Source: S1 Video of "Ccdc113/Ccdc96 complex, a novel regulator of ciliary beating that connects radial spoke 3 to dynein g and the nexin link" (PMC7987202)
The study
The authors look for proteins that link the large complexes inside the axoneme (radial spokes, the nexin-dynein regulatory complex and dynein arms) in the ciliate Tetrahymena thermophila. They delete genes for candidate proteins and compare swimming, ciliary beating and axoneme structure with wild-type cells.

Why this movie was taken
It is the wild-type control for three matching movies of mutant cells (CCDC113-KO, CCDC96-coDel and DRC3-coDel). Living cells in medium mixed with Ficoll were held between a slide and coverslip and filmed with a high-speed camera through a 63x oil objective. No fluorescent marker is described for this recording; the image is greyscale. It is a single panel showing part of one cell. Acquisition was at 200 frames per second (5 ms apart); the file has 600 frames. No clock or scale bar is seen in the two frames checked.

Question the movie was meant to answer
How do the cilia of a wild-type cell move through their beat cycle, in shape, angle and frequency?

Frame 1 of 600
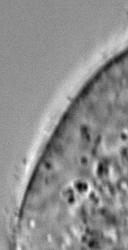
A living *Tetrahymena* cell is held under a coverslip so that the cilia projecting from one stretch of its cortex can be filmed side-on. Cilia grow from basal bodies arranged in longitudinal rows. Inside each, dynein arms use ATP to slide neighbouring doublet microtubules, and nexin-dynein regulatory complexes and the doublets' anchorage help turn sliding into bending. Radial spokes and the central pair help regulate which dyneins pull and when. In *Tetrahymena* generally, a fairly straight power stroke pushes fluid toward the posterior, then a bent recovery stroke returns the cilium closer to the surface, and neighbours beat slightly out of phase as metachronal waves. This wild-type cell supplies the normal shape, angle and rhythm against which loss of candidate linker proteins can be judged.

The cell looks intact, with a smooth, continuous cortex around cytoplasm full of granules and vesicles, some probably food vacuoles or mitochondria. Individual cilia are barely resolved: short dark specks and stubs lie just outside the cortex, probably parts of cilia that cross the focal plane, within a pale fringe that may be largely an optical halo. One frame cannot show whether they are beating, or in which phase or direction; that needs the following frames.

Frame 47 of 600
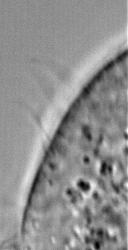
The cilia are beating, and this stretch of cortex has already begun its third round of extension. Axonemes that showed only as specks stand up as long, gently curved shafts, lean toward the upper cortex, shrink to stubs and reappear about 90–110 ms later, while the cytoplasmic granules barely shift. Dynein-driven doublet sliding is therefore moving the cilia against a nearly still cell body. In each round the shafts first slant toward the lower stretch, pass through the upright and then lean the other way over about 35 ms, probably the power stroke. The specks move outward over successive frames, so they are probably points where tilted cilia cross the focal plane, as in the three-dimensional recovery known for *Tetrahymena*.

At any one moment, some stretches of cortex carry extended cilia and others do not, which fits neighbours beating out of phase, though focus also contributes. The pale fringe persists throughout, so it is mostly optical halo. Successive frames all differ and follow one another smoothly, so at 5 ms each this is roughly 10 beats per second.

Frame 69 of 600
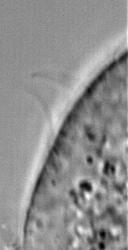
The cilia on this stretch of cortex complete one beat. The long shafts lean further toward the upper cortex, shorten to stubs and then stay low, while short specks appear along the upper cortex, probably tilted cilia crossing the focal plane during recovery. During this low phase, cilia farther down the cortex extend and lean in their turn. Short profiles slanting toward the lower stretch then rise at mid-cortex, stand upright and swing into two clearly curved shafts near where the cilia stood before. The cycle takes about 110 ms at 5 ms per frame, or 9 beats per second, and can be followed without a gap, so no hidden beat lies between.

These shafts are more strongly arched than the straightest one earlier because they are nearer the end of the stroke. Unequal sliding along the axoneme, shaped by drag from the Ficoll medium, probably produces the arch. Cortex and granules shift slightly together, so the whole cell or its preparation moves a little.

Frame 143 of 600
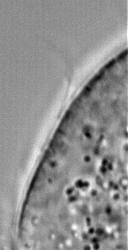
The cilia keep cycling between extended and low postures, so beating in this wild-type cell continues as a steady rhythm. Shafts stand away from the mid and upper cortex, lean toward the upper cortex, give way to low cilia or short specks, and return three more times, about 110–120 ms apart, or close to 9 beats per second. Lower stretches carry leaning shafts while the middle ones are low, which again shows neighbours out of phase. Each round starts on the lower-middle cortex and reaches the upper cortex several frames later, as in a metachronal wave.

Now a faint cilium leans close along the cortex before its outer part curves away. It was upright shortly before, so this is probably the end of its power stroke, with the bend concentrated near the base by locally unequal doublet sliding and the outer part lagging.

Late in the interval, the granules sharpen and the cortex shifts slightly. The cell has probably rolled or moved in depth, although a focus change is possible, so different cilia may now be in view.

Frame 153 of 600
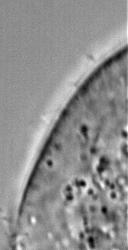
The cilia that stood clear of the upper cortex finish their power stroke and pass into the low phase, while the next beat begins lower down. The leaning cilium loses its outer part almost at once, leaving a short remnant, and thin profiles lie almost flat along the cell surface. As these lie low, a looped profile rises on the lower-middle stretch and becomes a nearly upright shaft within about 10–15 ms. Short, oblique specks stay spaced along the upper cortex. They are probably bent axonemes sweeping sideways close to the cell in recovery, where drag is lower. The interval spans 50 ms, just under half a beat, so upper cilia in recovery and lower ones at the start of a stroke are what a travelling wave would give.

One granule near the cortex sharpens and a more interior one fades. That supports a slow roll or depth change of the whole cell, though refocusing remains possible.

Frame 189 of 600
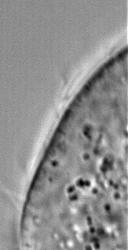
The cilia complete a little more than one beat, and the order of postures is clear. Short specks, probably bent cilia crossing the focal plane, give way to two long, nearly straight shafts. Within about 30 ms these have leaned toward the upper cortex and are followed by thin profiles lying along it. The cilia stay low, specks return, and two more arched shafts rise near the same site before low, oblique profiles replace them again.

Matching postures recur about 120 ms apart, or roughly 8–9 beats per second. A beat twice as fast is excluded, because the cilia are low midway between the extensions. The brief extension and longer low phase fit a quick power stroke followed by a slower recovery, with radial spokes and the central pair probably helping dynein activity switch between doublets. The shafts swing toward the upper cortex both times, so that is probably the power-stroke direction.

Some granules fade while others sharpen and the cortex shifts inward slightly, consistent with continued slow rolling, though refocusing is possible.

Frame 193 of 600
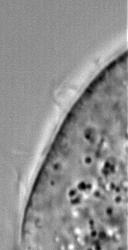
Neighbouring cilia are at different phases of the beat. On the lower stretch of cortex, an extended cilium stands out at a steep angle, and its shaft or a close neighbour's then swings toward the upper cortex over about 20 ms until it lies almost along the cell surface. Meanwhile, the short specks on the upper stretch give way to a hooked profile, probably one strongly bent cilium, although two overlapping cilia could look similar. The fairly straight sweep is probably the end of a power stroke, since it runs the same way as the sweeps at mid-cortex in earlier beats. The hook is probably a recovery bend or the first rise of the next stroke. If so, dyneins are driving a broad swing in one cilium while uneven sliding holds a tight curve in another.

The interval covers only about a fifth of a beat, so it shows phase difference but says nothing new about frequency. Granules shift together and one sharpens, consistent with slight whole-cell movement.

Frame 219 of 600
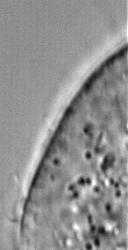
The cilia of the upper stretch pass through another extended phase and drop back low, taking just over one beat. The hooked profile shrinks, then long, fairly straight shafts reach well clear of the middle cortex. In later frames the extended shafts lie progressively nearer the upper cortex and lean that way, before only short specks remain. This supports a power stroke toward the upper cortex, with axonemes kept nearly straight while dyneins drive a bend near the base. Neighbours farther up also extend in turn, as in a metachronal wave, so the sweep combines rotation of single shafts with a delay between them. As the upper cilia become low, short oblique shafts reappear on the lower stretch, so the two stretches remain out of phase.

Granules throughout the cytoplasm blur or sharpen together and then largely return to their earlier appearance, too coordinated for independent organelle transport. The movement behind this alternates almost every frame, much faster than the beat, so it is probably vibration of the preparation rather than rocking by the cilia.

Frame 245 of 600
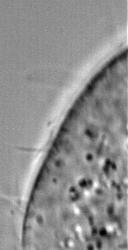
Cilia on the middle and upper cortex make a power stroke. A shaft first stands out nearly at right angles to the cell's long edge. Two long, gently arched shafts then lean toward the upper cortex, and a fainter one leans further still, before only short stubs remain. Their bases lie close together, and the tilt of the same shafts grows from frame to frame, so this ordered change in angle strengthens the case for a power stroke toward the upper cortex. Dyneins probably drive a mainly basal swing while the shaft stays nearly straight.

Extended cilia then return in a similar posture, but nearer the lower stretch, so matching these two moments would not give one cilium's period. The lower-middle neighbours extend first and those above follow, as in a metachronal wave.

Cytoplasmic granules shift and sharpen together, then partly reverse. This trembling is much faster than the beat and probably comes from vibration of the preparation, not from the cilia pushing the cell.

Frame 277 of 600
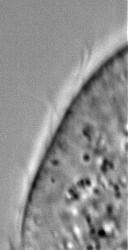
Extended cilia appear successively nearer the upper cortex in two rounds, so the stroke is probably passing from neighbour to neighbour as a metachronal wave. A shaft first stands nearly at right angles on the lower-middle stretch; others then appear higher up, leaning toward the upper cortex, and only specks and low profiles remain. The round then repeats: extended shafts return on the lower-middle stretch, steeper ones follow at mid-cortex, and finally cilia at several sites lean close along the surface.

Two motions add together here. Single shafts rotate toward the upper cortex while their bases stay put, and the extended state also moves on to new bases, farther than one cilium could reach. The power stroke and the wave therefore appear to run the same way along this stretch. Shared fluid drag probably helps time neighbouring dynein cycles.

The two outward postures are about 110 ms apart, or close to 9 beats per second. Late on, granules across the cytoplasm shift and change focus together, consistent with the cell tilting or rolling slightly, or with a focus change.

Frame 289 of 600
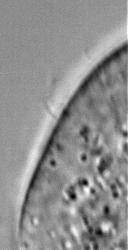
The cilia at mid-cortex finish one power stroke, lie low, and begin to rise for the next at almost the same site. A long, nearly straight shaft stands out and is rotated toward the upper cortex, which fits a power stroke in that direction with bending mostly near the base. The shaft then fades without clearly changing angle, so it probably leaves the focal plane. Thin profiles lie along the surface, probably in recovery, while a lower neighbour leans out briefly, out of phase.

Finally a short curved profile appears with a separate segment beyond it, either one arched cilium dipping out of focus or two cilia. This comes about 50 ms after the straight shaft, roughly half a beat. The two postures are different parts of the cycle, the late power stroke and the rise before the next one, so the short gap does not mean a doubled beat rate.

Granules shift slightly together, consistent with slight movement of the whole cell or preparation.

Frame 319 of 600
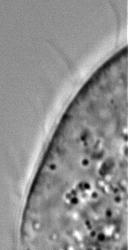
The cilia run through another extension, low phase and re-extension, again shifting toward the upper cortex. The arched profile at mid-cortex is followed by shafts leaning slightly higher, then others higher still, while lower neighbours extend and lean in their turn. Specks and thin profiles along the surface replace them, probably bent cilia in recovery. Profiles slanting toward the lower stretch then rise, stand upright, and long shafts lean at the upper-mid site and beyond it.

The two final shafts curve with their outer parts lagging away from the upper cortex. Viscous drag on a basally driven swing toward the upper cortex could produce that trailing curve, supporting the proposed power-stroke direction, though a dynein-generated bend could look alike.

Extended cilia return to nearly the same site after about 110 ms, close to 9 beats per second, with one low phase between.

Granules shift together and clustered ones become distinct, suggesting gradual whole-cell rolling or tilting here, unless focus drifted.

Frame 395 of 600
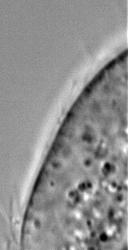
The cilia keep cycling through about three and a half more beats, with long shafts on the mid and upper cortex alternating with low phases. Each time, profiles slanting toward the lower stretch rise at mid-cortex, straighten into upright shafts, and then lean and arch toward the upper cortex before almost all go low. Extended cilia farther up follow those at mid-cortex by a few frames, as in a metachronal wave. The upright postures recur about 110 ms apart, or 9 beats per second.

Some leaning shafts carry a sharp bend, the outer part trailing away from the upper cortex. Drag during a power stroke could produce this, as could the start of recovery or an overlapping neighbour. Finally, several cilia extend on the lowest stretch while upper ones are low or faint, again out of phase.

Early on, some granules fade as a larger inclusion sharpens, and the new arrangement then largely persists. The cell probably tilted or rolled to a new depth, though focus drift is possible.

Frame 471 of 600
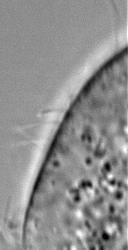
The cilia on neighbouring stretches of cortex alternate, supporting a metachronal wave. Arched shafts extend on the middle to upper-middle cortex, give way to specks and low profiles, then return twice, about 110 ms apart. As the upper-middle cilia become low, short profiles and shafts appear nearer the lower stretch and extend in their turn. This fits about 9 beats per second, and each cycle can be followed continuously, so faster multiples are excluded.

The arched shafts lean toward the upper cortex with their tips trailing. The current ones, nearer the lower stretch, are straighter and lean the other way. Upright and then leaning postures followed this slant in the earlier rounds, so these cilia are probably beginning the power stroke. Extended cilia now stand on the lowest, middle and uppermost cortex, separated by low ones, perhaps marking successive wave crests.

Granules in one cluster fade as neighbours sharpen, with little displacement, suggesting slight continued tilting of the cell or focus drift.

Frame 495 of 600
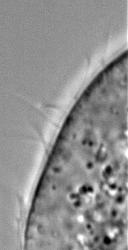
The extended posture passes along the cortex from neighbour to neighbour, strengthening the case for a metachronal wave. Outward shafts at mid-cortex give way to shafts leaning toward the upper cortex at slightly higher sites. A long, arched one then stands on the upper stretch and an extended cilium appears at the uppermost edge, while low profiles and specks follow behind, probably in recovery. As the uppermost cilia lean, mid-cortex cilia rise outward again, then lean toward the upper cortex. The wave therefore travels about one crest spacing per beat, as expected if simultaneous extensions mark successive crests.

Outward postures recur at mid-cortex after about 110 ms, close to 9 beats per second. The mid-cortex cilia are low midway, which excludes a doubled rate.

Granules sharpen, blur and sharpen again together, with a slight shift of the cortex. This trembling is much faster than the beat, so it is probably vibration of the preparation and not the cell rocking with its cilia.

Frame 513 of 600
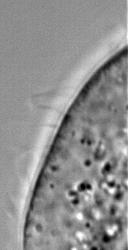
The mid-cortex cilia run through most of a beat, with the order of postures expected for a power stroke toward the upper cortex. Long shafts lean and arch that way, then shrink within roughly 30 ms, leaving thin profiles and specks close to the cell, probably bent axonemes in recovery. After a longer low phase, oblique profiles reappear pointing toward the lower stretch, as if dyneins were starting the next basal swing. Two shafts now converge at their outer ends, either neighbours or one looped cilium. Lowest cilia extend while mid-cortex ones are low, keeping the stretches out of phase.

The outward-slanting posture returns after about 90 ms, slightly before its earlier phase, fitting a beat of roughly 9–11 per second.

Granules alternately blur and sharpen faster than the beat, and at a constant rate, so vibration of the preparation is more likely than ciliary thrust. Their small net shift with the cortex still indicates slow whole-cell drift.

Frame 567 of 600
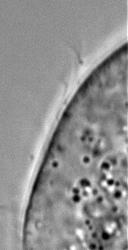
The cilia repeat the same pair of postures along the cortex, supporting a steady beat coordinated as a metachronal wave. Outward mid-cortex shafts give way to arched shafts higher up that lean toward the upper cortex with tips trailing, then most cilia go low. The whole sequence then runs twice more, so that an arched upper shaft now stands near the end of its third stroke. Each posture recurs after about 110 ms, or 9 beats per second, and the low phases between are visible, so other rates are excluded.

Between extensions, one profile folds into a hairpin, either a strongly bent axoneme or two crossing neighbours. Thin mid-cortex profiles lie along the surface, probably in recovery.

Granules tremble at first, then several clusters resolve into separate spots and new ones appear as the cortex shifts slightly. This lasting change exceeds the trembling, so the cell probably tilted or changed depth, unless focus moved.

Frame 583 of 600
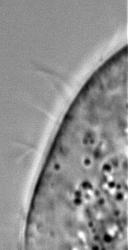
The cilia go from the end of one power stroke through recovery into the next outward phase, about 80 ms apart, somewhat less than one beat. The arched upper shaft breaks into short pieces and disappears, leaving specks and thin profiles close to the cortex, probably bent axonemes sweeping sideways out of focus. On the lowest stretch, an outward shaft is followed within about 20 ms by shafts leaning close along the surface toward the upper cortex, then by specks. This repeats the proposed power-stroke direction at a second site, although neighbours could contribute.

An arched cilium next stands at the uppermost edge, and short shafts later rise at mid-cortex. Now three adjacent groups extend together, roughly at right angles to the surface, while the lowest and uppermost cilia are low. Their similar postures suggest small phase differences between near neighbours, as within one broad metachronal crest.

Granules and cortex shift slightly together, indicating whole-cell drift; their intermittent blurring is probably vibration of the preparation.

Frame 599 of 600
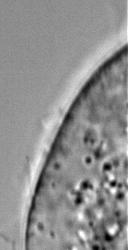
The cilia swing together through a power stroke and then drop into recovery, giving one of the clearest sequences in the movie. Over about 30 ms the adjacent upper and mid-cortex shafts rotate from outward to steeply leaning toward the upper cortex. The uppermost is arched with its tip trailing, as expected if dyneins drive a mainly basal swing against viscous drag. They then shorten to fragments and small hooks close to the cortex, probably axonemes bent by unequal sliding and sweeping out of focus. By the end nearly all are low.

The lowest cilia stand outward only as the upper ones already lean, then swing the same way and fold toward the surface later. Taken alone, this delay could suggest a wave running toward the lower stretch. However, crests in the earlier beats moved toward the upper cortex, and the lowest cilia lie nearly one crest spacing away, so they probably belong to the following crest.

Some granules near the cortex fade as others sharpen, consistent with slight cell tilting or focus drift.

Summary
Over about 3 s (600 distinct frames at the stated 5 ms), cilia on one stretch of a wild-type *Tetrahymena* cortex kept beating while the cell body stayed nearly still. Dynein arms slide doublet microtubules. Linkage and regulation by nexin-dynein complexes, radial spokes and the central pair are known from other work to turn sliding into alternating bends. In every round, shafts rose slanting toward the lower stretch, stood upright, then leaned toward the upper cortex over about 30–35 ms, probably the power stroke. Short specks and thin profiles along the surface followed, probably bent cilia recovering partly out of the focal plane. Similar postures returned about every 22 frames, or 110 ms, for example around frame 189 (0.9 s) and frame 495 (2.5 s). Extension passed from the lower-middle to the upper cortex as a metachronal wave. The clearest sequence, at about 2.9–3.0 s (frames 583–599), ran from outward shafts, through a steep lean, to nearly all cilia low. Cortex and granules drifted slightly. They also trembled much faster than the beat, probably from vibration of the preparation.

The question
The movie answers much of this. Wild-type cilia extend as long, fairly straight or arched shafts, swing from slanting one way, through perpendicular, to steeply leaning the other, then stay low for longer. Frames 245, 277, 495 and 567–599 show this best. The beat takes about 22 frames on average (mostly 20–25), which is about 9 beats per second at 200 frames per second. The count in frames is firm. The rate is lower than published values of 21 ± 9 Hz in held cells (PMC12517402) and about 42 Hz (PMC9776847). Ficoll drag or confinement may slow these cilia, or the file's time scale may not be the recording rate. Recovery shape, exact angles and anatomical stroke direction are not resolved: single cilia leave focus and the cell's poles are not identified. Since the power stroke runs from anterior to posterior in *Tetrahymena* (PMC9776847), the upper cortex is probably toward the posterior. This single wild-type recording makes no mutant comparison.

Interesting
1. Extension travels toward the upper cortex, the same way as the power stroke, covering about one crest spacing per beat and farther than one cilium reaches. I am fairly confident of this for the middle and upper stretch, less so for the lowest, whose later extension at frame 599 probably belongs to the next crest. Imaging the cortex from above, at different viscosities, would give the full wave direction and test hydrodynamic coupling.

2. Some leaning shafts have outer parts that trail (frames 319, 395, 567). This could mean a basally driven swing resisted by drag, or an active distal bend. I am fairly sure of the shape, unsure of the cause. Tracing curvature in single cilia with and without Ficoll would separate them.

3. Extension at mid-cortex occupies roughly a third of each beat, suggesting a fast power stroke and slow recovery. Confidence is moderate, because out-of-plane motion hides cilia. In other work, recovery runs in a plane parallel to the surface (PMC9776847), which would explain why it is hardly seen here. Fast three-dimensional imaging of sparsely labelled cilia would measure both phases.

